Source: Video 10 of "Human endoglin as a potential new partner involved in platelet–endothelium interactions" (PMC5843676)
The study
The authors ask whether endoglin, a membrane glycoprotein of endothelial cells that platelets lack, takes part in platelet-endothelium interactions. They use human platelets, cultured cells, protein-coated surfaces and mice.

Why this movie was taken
It is one of four (Videos 9-12) comparing human aortic endothelial cell (HAEC) monolayers that were untreated, treated with endoglin siRNA, or silenced and then given an endoglin expression vector, with the chemokine CXCL12 as indicated. Which condition this file shows is not certain. Human platelets labelled with calcein (green) were perfused into a flow chamber coated with HAEC, left without flow for 10 min, then subjected to flow at 2 dynes/cm2. The HAEC are not described as labelled. Single panel, fluorescence microscopy, 10x according to the methods; no scale bar. The printed clock runs from 0:00:00 to 0:02:04 (read as h:mm:ss), 86 frames; the text gives the flow period as 2 min in one place and 5 min in another.

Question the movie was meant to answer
How do platelets on this endothelial monolayer behave over time under flow, for comparison with the other treatments?

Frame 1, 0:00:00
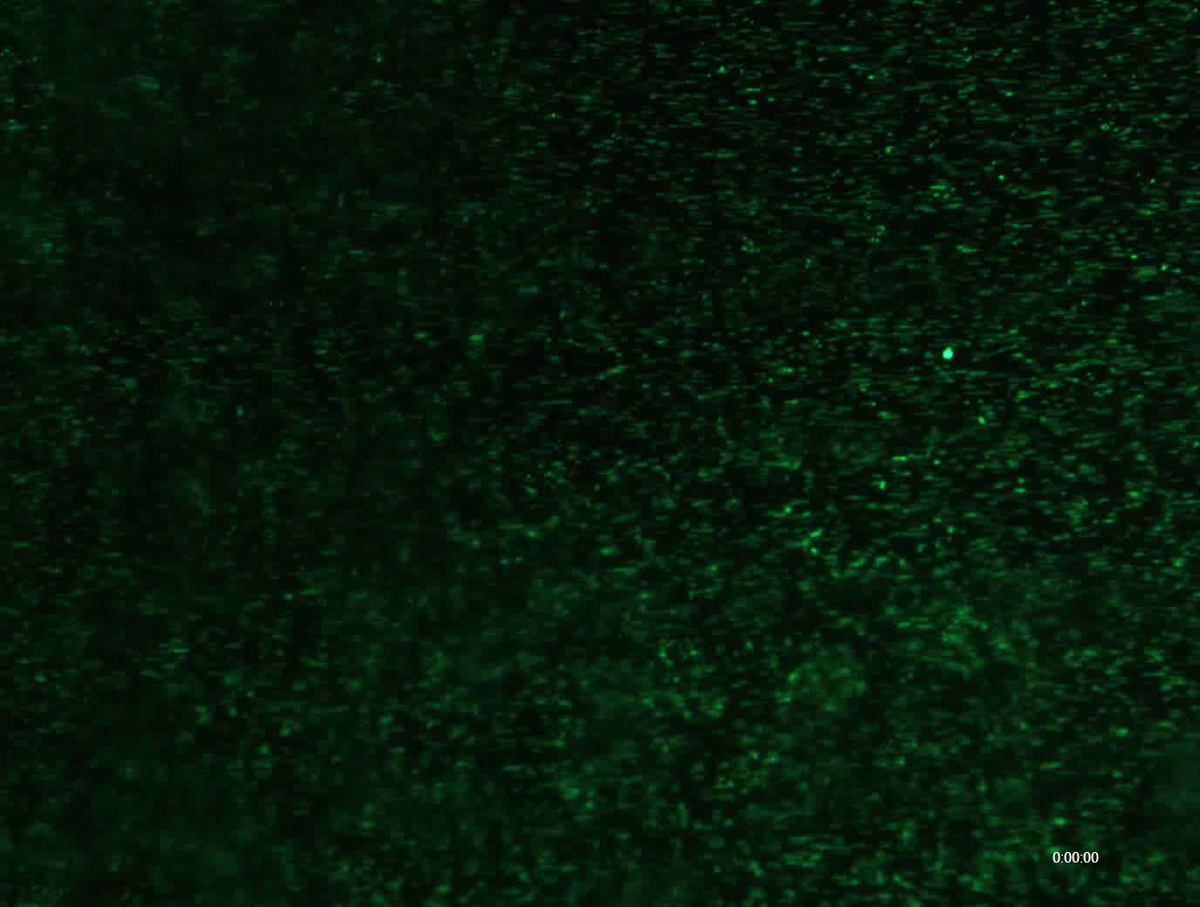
Human platelets lie densely over an aortic endothelial monolayer and many already seem to be moving. Calcein, retained in the cytoplasm of platelets with intact membranes, reports where they are but not whether they are activated; the endothelial cells beneath are unlabelled. Healthy endothelium normally keeps platelets off by releasing nitric oxide and prostacyclin and by presenting few adhesive ligands. Adhesion requires receptor-ligand bonds that outlast the drag of flow. Human endoglin carries an RGD motif, a sequence that platelet integrin αIIbβ3 can recognise, and CXCL12 can activate platelets through CXCR4, shifting that integrin toward its high-affinity state. Ten static minutes let platelets settle and bind; shear at 2 dynes/cm2, low for an artery, then tests which bonds hold. With the condition unknown, this movie alone cannot assign retention to endoglin.

At clock zero, many platelets appear as short streaks along one shared axis, as expected if they travel with the flow during the exposure, so flow has probably begun. Scattered compact points, and clusters among hazier patches, may be platelets held on endothelial cells, but one frame cannot separate bound from slow. The lone very bright body is perhaps an aggregate. The sparser, blurred side may reflect focus or illumination rather than fewer platelets.

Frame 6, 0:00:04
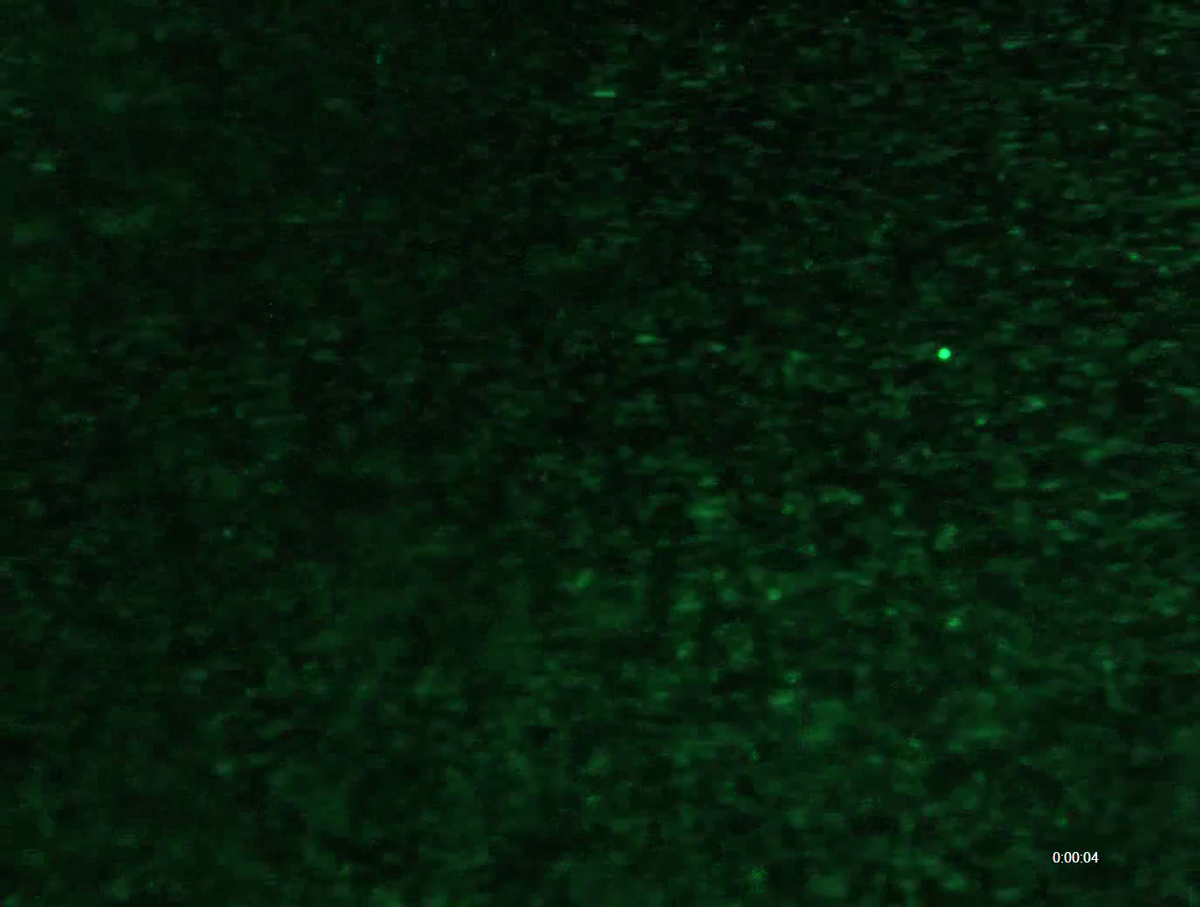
Flow is now separating a mobile platelet population from a minority of bound ones. Most platelets are still drawn out along the same axis, and bright streaks turn up in new places from moment to moment, which supports the earlier reading that these platelets are being carried along. The brightest body, by contrast, stays attached, and a small compact platelet near it holds its place throughout, as do others. Over four seconds, while neighbours stream past, such near-stillness means they are probably tethered to the endothelial surface rather than merely slow. The bright body slides along the flow axis by about a third of its own diameter relative to that fixed neighbour, so its first bonds probably yielded or re-formed before holding it.

Fine detail fades by 0:00:04, yet the total calcein signal rises by nearly a tenth, so this is not loss of platelets. Flow is probably carrying or lifting free platelets above the focal plane, with compression adding blur. The bonds involved, integrin or otherwise, cannot be told from calcein.

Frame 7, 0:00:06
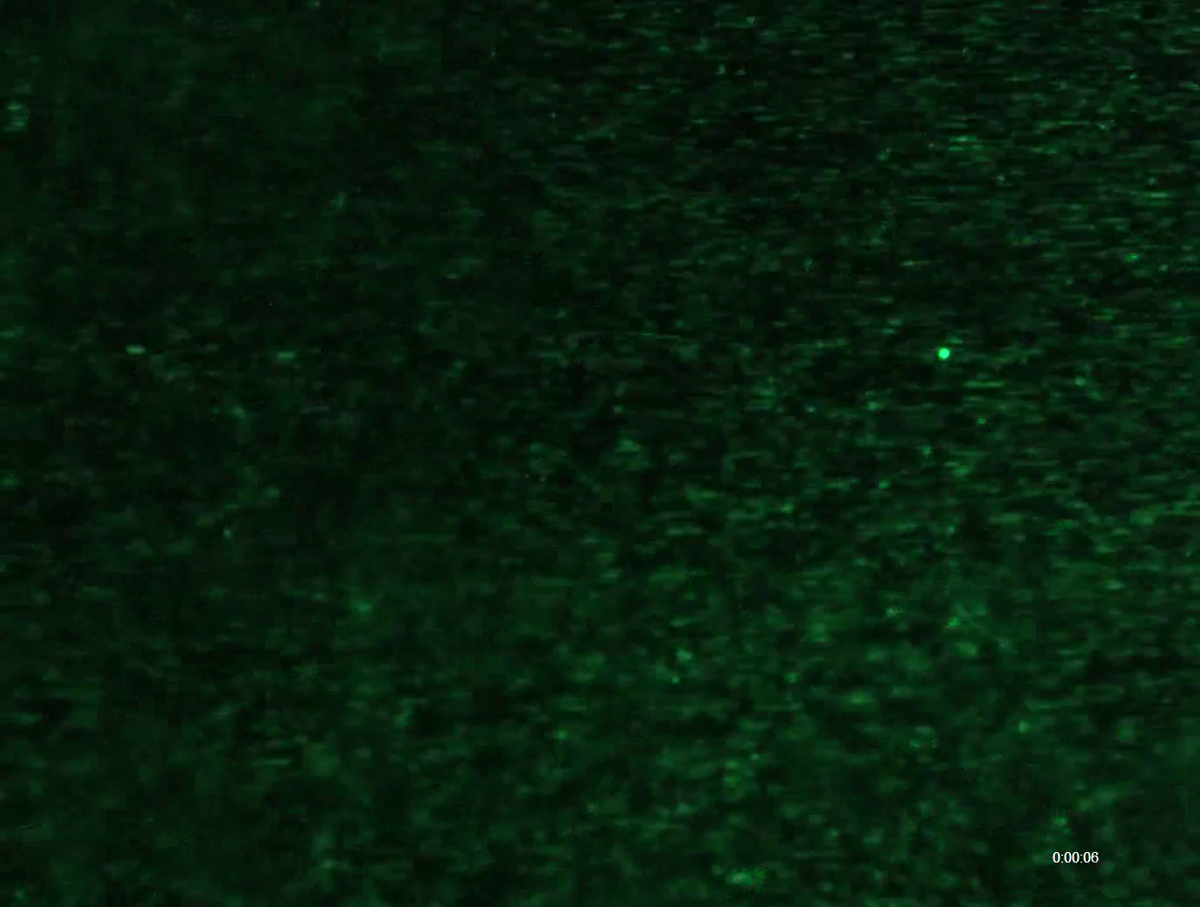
Flow continues to sort the platelets: the mobile majority are swept along while a scattered minority resist the drag. The moving platelets now draw longer, more numerous parallel streaks, most clearly above and around the brightest body. They may be travelling faster as flow builds, although sharper focus on this layer could also make the streaks stand out.

Beneath them, at least half a dozen dim, compact platelets keep the same positions relative to one another across these two seconds. This extends retention beyond the bright body, and adhesive bonds at separate sites on the monolayer probably hold them. One compact spot visible before is no longer evident; it may have detached, passed through or faded out of focus. The bright body's displacement is now negligible, so its early slide has nearly stopped.

Two seconds of stillness cannot tell lasting, integrin-mediated adhesion from brief tethering, or show whether these platelets bound during the static period.

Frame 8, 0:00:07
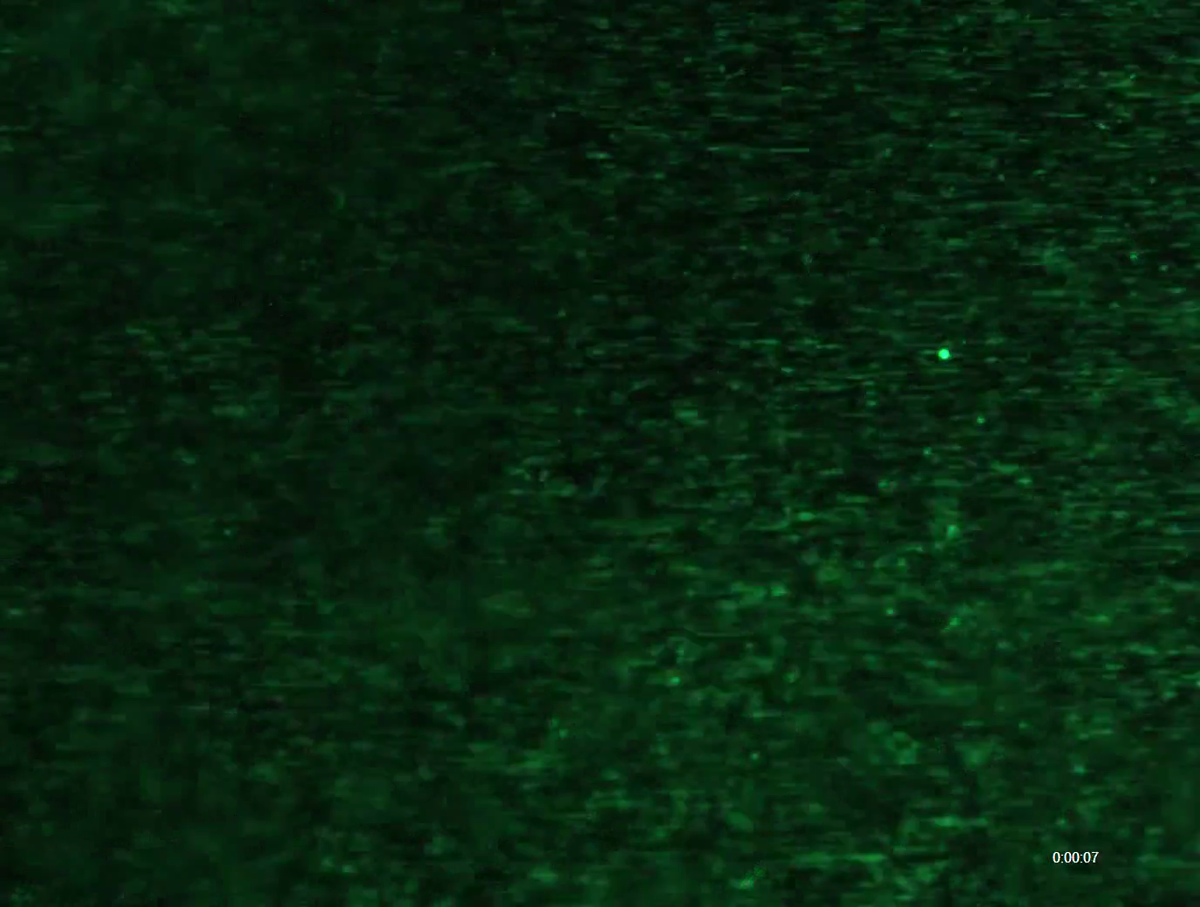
Flow sweeps a denser cloud of free platelets over the monolayer while the bound ones hold on. The calcein signal rises by about a fifth within this second, equally on the denser and dimmer sides, so it is not local adhesion; platelets are probably being brought in, or lifted from upstream surface, at heights above the focal plane. Most free platelets near focus are again drawn into parallel streaks. Streak lengths vary between neighbours, probably because in laminar flow platelets farther above the endothelium travel faster than those skimming it.

The brightest body and several dim, compact platelets around it keep their positions, so their adhesion has outlasted another second of drag. Some of these small platelets stand out more clearly, which need not mean new binding. Two short bright marks on the dimmer side are gone, as expected of passing platelets. A compact bright spot within a hazy patch has appeared among the held platelets; it could be a newly captured platelet, a small cluster or one in transit, and only persistence would show capture. No held platelet clearly detaches.

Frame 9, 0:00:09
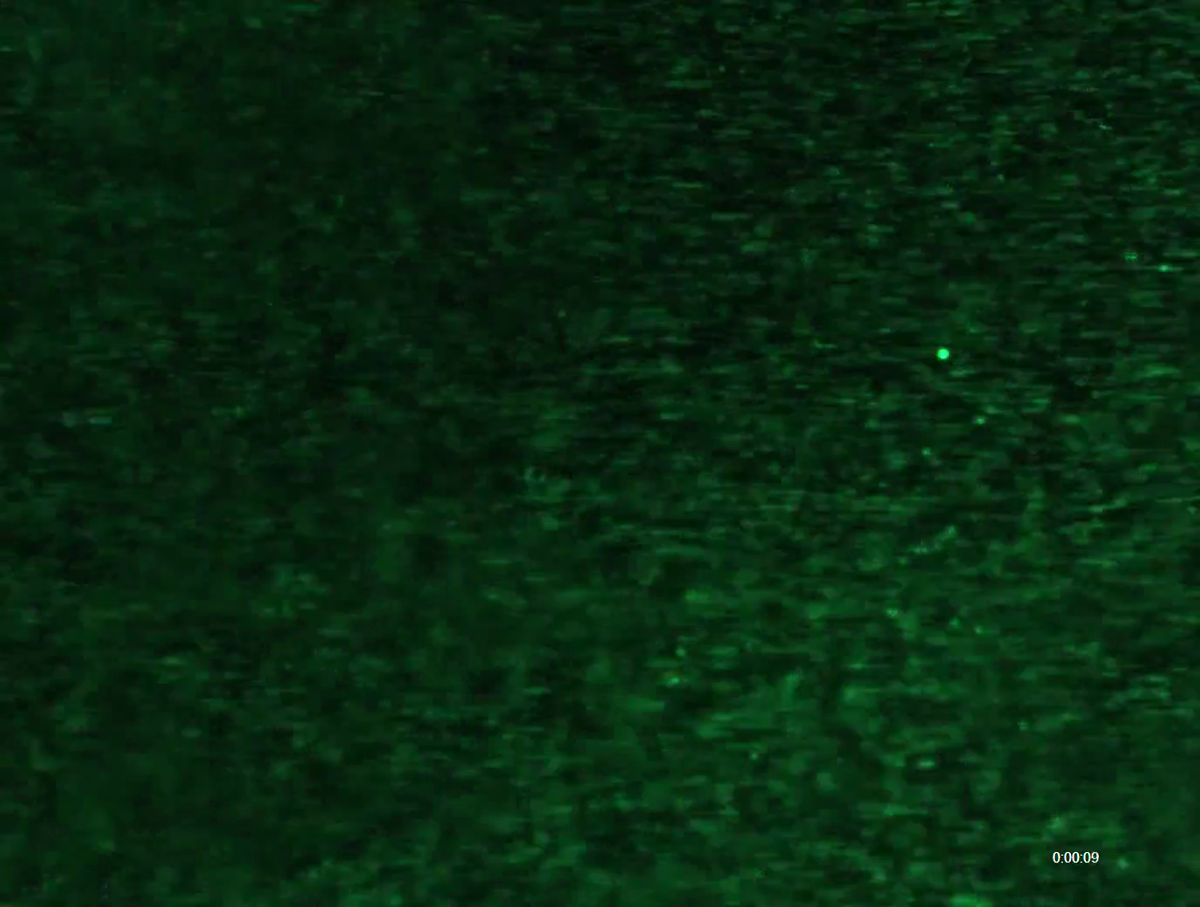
The adhesive contacts are holding while flow keeps replacing the platelets above them. The brightest body and at least five small compact platelets keep their positions over these two seconds, so the bound population is stable at this shear so far.

The compact spot within a hazy patch, left open in the last note, is still in place, which favours a held platelet over one in transit. The haze around it has gone, probably because unbound platelets drifted past out of focus. The spot now forms one end of a short row of points, some faintly present before, lying obliquely to the flow. Several platelets may be bound side by side, perhaps along an endothelial border or exposed matrix, but the unlabelled monolayer cannot show which.

One further dim point appears nearby and may be a new capture or merely unmasked. Free platelets' streaks look somewhat shorter and hazier in places, giving no support to continued acceleration.

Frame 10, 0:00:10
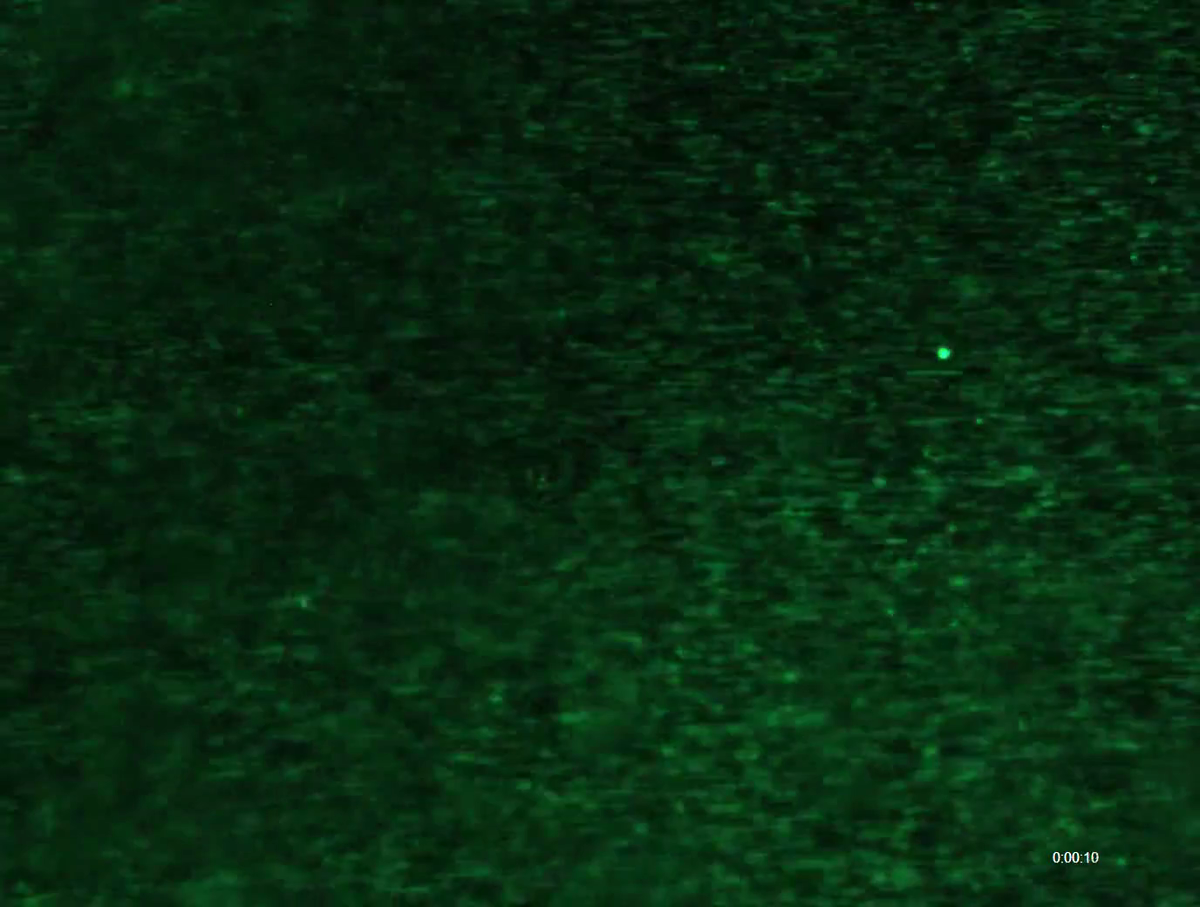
Bound platelets at several sites still withstand the drag, while flow keeps exchanging the free ones around them. The brightest body and at least four compact platelets near it stay in place for another second, so their bonds continue to outlast this shear.

The oblique row from the last note is harder to see but not clearly broken: the compact spot at its end persists, supporting capture, and weak points remain at several of its other sites under the haze. Several platelets bound side by side remain plausible. The haze itself, about 60% above the signal at clock zero, has stopped rising steeply, so the passage of free platelets overhead is probably near its peak. One neighbouring dim point can no longer be made out, and a brighter short body farther along has gone, as expected of one in transit.

Several new compact, hazy bodies appear among the held platelets. They could be slow rollers, fresh captures or platelets just above the monolayer. Long, thin streaks beside the brightest body mark free platelets passing close by without visibly joining it, so there is no sign yet of aggregate growth.

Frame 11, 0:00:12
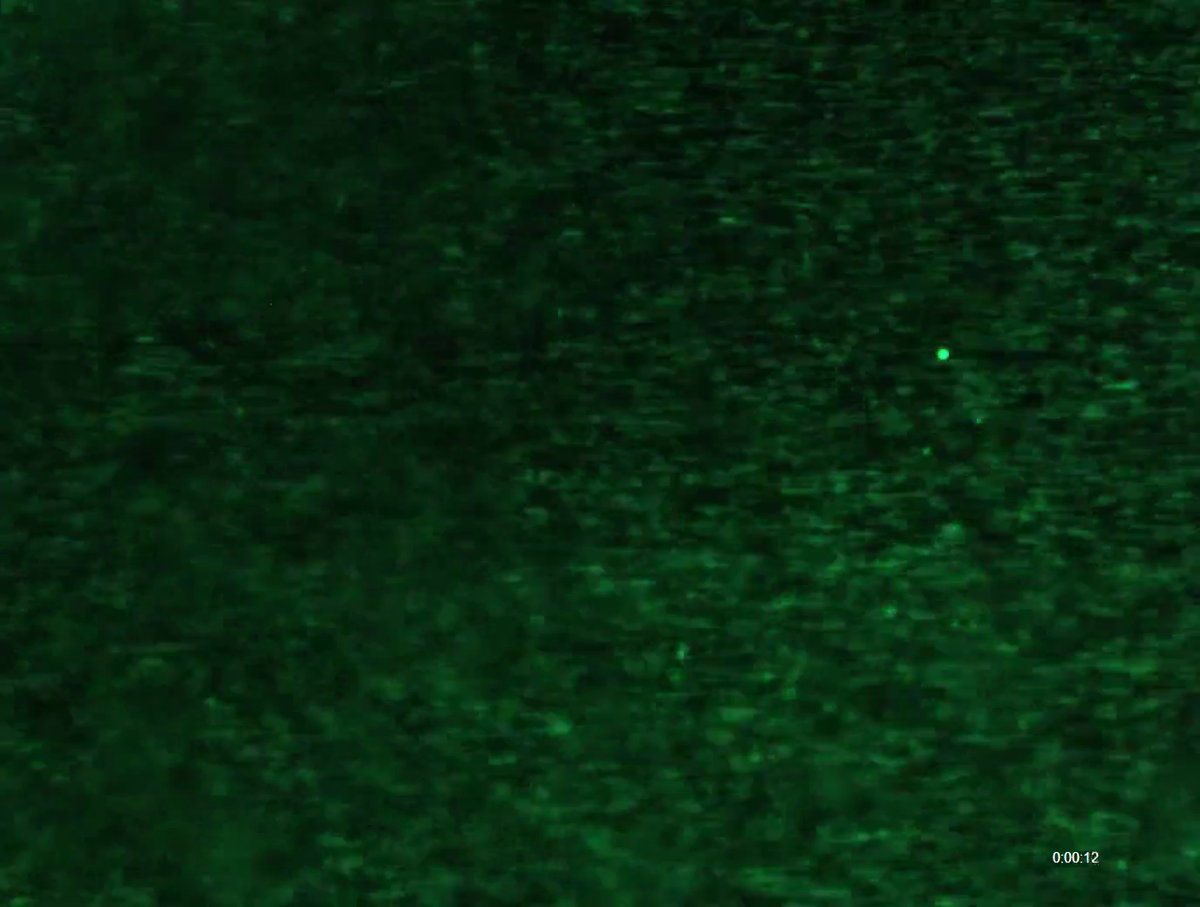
Adhesion remains selective: the established platelets hold against the drag, while most contacts with the monolayer leave nothing behind. The brightest body and at least five compact platelets downstream or upstream of it and to its side keep their positions over these two seconds. One of them, barely visible before, is clearer now, so flickering visibility among held platelets probably reflects haze from passing ones more than cycles of release and rebinding. A few dim points also reappear beside a held platelet, so their earlier loss need not have meant detachment.

Most of the compact, hazy bodies raised in the last note as possible captures are gone from their places, which favours transit or very brief tethering over firm adhesion. Similar bodies now lie elsewhere and are equally unproven. A couple of faint points on the dimmer side also persist, so retention may extend across the monolayer, although fixed debris could look the same. The brightest body has not grown, so it shows no sign of recruiting platelets.

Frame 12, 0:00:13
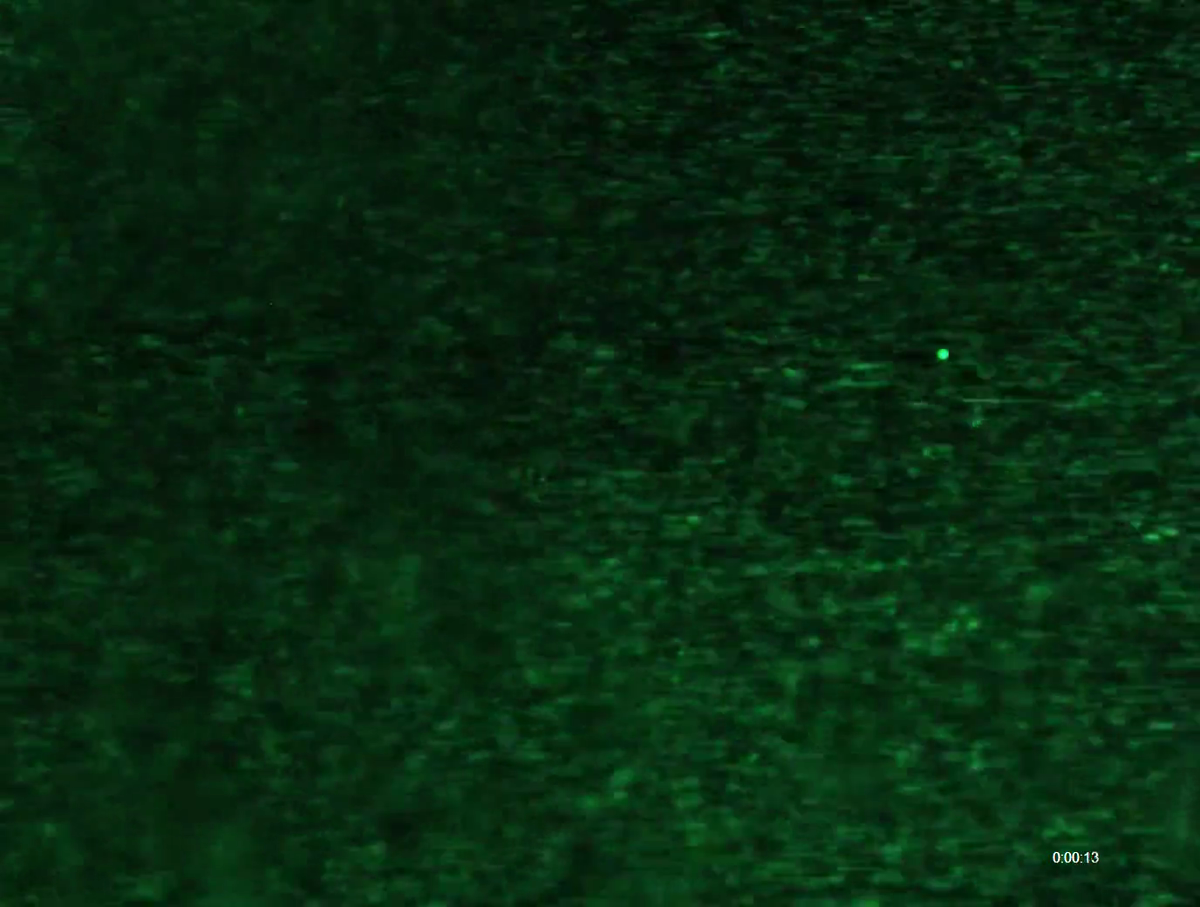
Adhesion stays limited to fixed sites, and one local group of platelets now looks more convincingly bound. The dim points that reappeared at 0:00:12 keep their positions and stand out more brightly as a small oblique cluster. This supports several platelets held close together, perhaps where the endothelium offers more ligand. Calcein cannot separate recruitment of new platelets from clearing haze or passing ones overlapping them.

The brightest body and the two compact platelets nearest it also hold, although a long, thin streak shows a free platelet sweeping close past one of them. Another compact platelet beside the oblique cluster is no longer evident; it may have let go or be hidden, and earlier reappearances make one missing view weak evidence for release. A hazy body has faded to a faint point in the same place, as if a bound platelet had been veiled by passing ones. A bright short pair at the edge of the view is new and probably in transit.

